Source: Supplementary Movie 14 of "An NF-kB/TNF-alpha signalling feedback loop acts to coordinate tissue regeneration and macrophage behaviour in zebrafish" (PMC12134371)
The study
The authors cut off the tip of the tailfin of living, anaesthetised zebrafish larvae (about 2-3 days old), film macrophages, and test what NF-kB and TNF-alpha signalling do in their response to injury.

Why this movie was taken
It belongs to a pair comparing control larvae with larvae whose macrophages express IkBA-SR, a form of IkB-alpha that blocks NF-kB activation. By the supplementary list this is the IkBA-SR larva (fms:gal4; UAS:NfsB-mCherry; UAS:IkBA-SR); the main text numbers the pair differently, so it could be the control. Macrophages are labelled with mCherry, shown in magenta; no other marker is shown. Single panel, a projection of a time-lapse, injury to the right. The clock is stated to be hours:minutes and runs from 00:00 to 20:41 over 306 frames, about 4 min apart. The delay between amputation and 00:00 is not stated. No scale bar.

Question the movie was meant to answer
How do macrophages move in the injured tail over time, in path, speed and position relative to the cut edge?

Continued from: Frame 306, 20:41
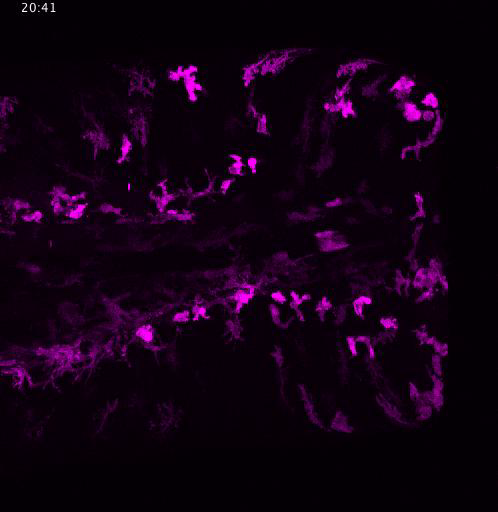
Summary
After the tailfin is cut, macrophages crawl through the fins to the wound, hold at a boundary they rarely seem to cross, and keep exchanging places with roaming cells. At 00:00 a few compact macrophages lie in a loose row behind the presumed edge; bright macrophage area there dips over the first hour, then rises, with a dense column by 02:38 and cells at the dorsal corner by 05:17. That corner empties by 05:54 as macrophages run back along the dorsal margin, and refills at 06:38; bright area along the whole edge then doubles between 06:14 and 07:31, the main wave of arrival. It stays near that level until about 18:00 and ends roughly a quarter lower, though total edge signal falls only about a tenth. Within that plateau cells clump (10:06), line nearly the whole edge (11:48), then clear the stretch between dorsal corner and body axis (12:20), while the corner stays occupied. A dense patch just ventral to the axis forms from about 06:40 and persists. Corner cells repeatedly flatten, bunch and regroup (15:36, 17:38), and crawling continues at 20:41. One trunk macrophage probably divides (12:32–12:53). Local cues or debris probably hold cells at the edge, but neither is labelled. mCherry reports cell position, not NF-kB or TNF-alpha activity.

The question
The movie answers this partly. Macrophages gather at the edge and remain there at 20:41, but individual paths are not simply inward. One comes in from the trunk along the dorsal margin, nears the wound-side fin and turns back (08:57–09:34); one leaves from just behind the edge and can be followed trunkward (10:06–10:38); others crawl along the cut between axis and corner (14:10–14:47, 16:12–16:37). Speed alternates between pauses and runs: the margin cell covers about two thirds of the stump's height in 20 to 25 minutes, the departing one about a third in half an hour. Without a scale bar these cannot be given in micrometres. Crowding and frame spacing leave many identities inferred, and the earliest response may be missed. If this is the IkBA-SR larva, strong motility, arrival and edge-holding survive NF-kB blockade. Whether they are normal cannot be judged from the paired movie, which lasts only 02:13 and so has no counterpart to the main wave or the late hours. Tracked controls are needed, and the larva's identity must be confirmed.

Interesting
Macrophages repeatedly visit stationary feathery cells in the dorsal fin (13:25–13:46, 17:54, 20:41), and one moves onto a weakly labelled body over the axis at 17:54 and stays. The feathery cells, possibly xanthophores or mesenchyme, may offer adhesion, attractants or debris. I am fairly confident about the visits, but not about attraction, since depth is collapsed. A xanthophore marker, three-dimensional tracking and ablation of the feathery cells would test it.

The axis-level patch persists from about 07:00 while the dorsal corner turns over, suggesting a longer-lasting cue there, perhaps from damaged notochord or nerve. At least one macrophage joins it from the corner, so it is not sealed; whether the same cells stay is unknown. Photoconverting patch and corner macrophages would compare residence times, alongside debris markers and cuts that spare the axis.

A fine network below the trunk axis brightens steadily between 00:00 and 20:41, its mean signal more than doubling, while a dorsal feathery cell changes little, which argues against a global change in brightness. Differentiating pigment cells, rising reporter expression or changing focus could explain it. I am confident the signal increases, but not about its cause. Co-labelling macrophages, xanthophores and vessels in cut and uncut larvae, imaged at matched depth, would separate these.

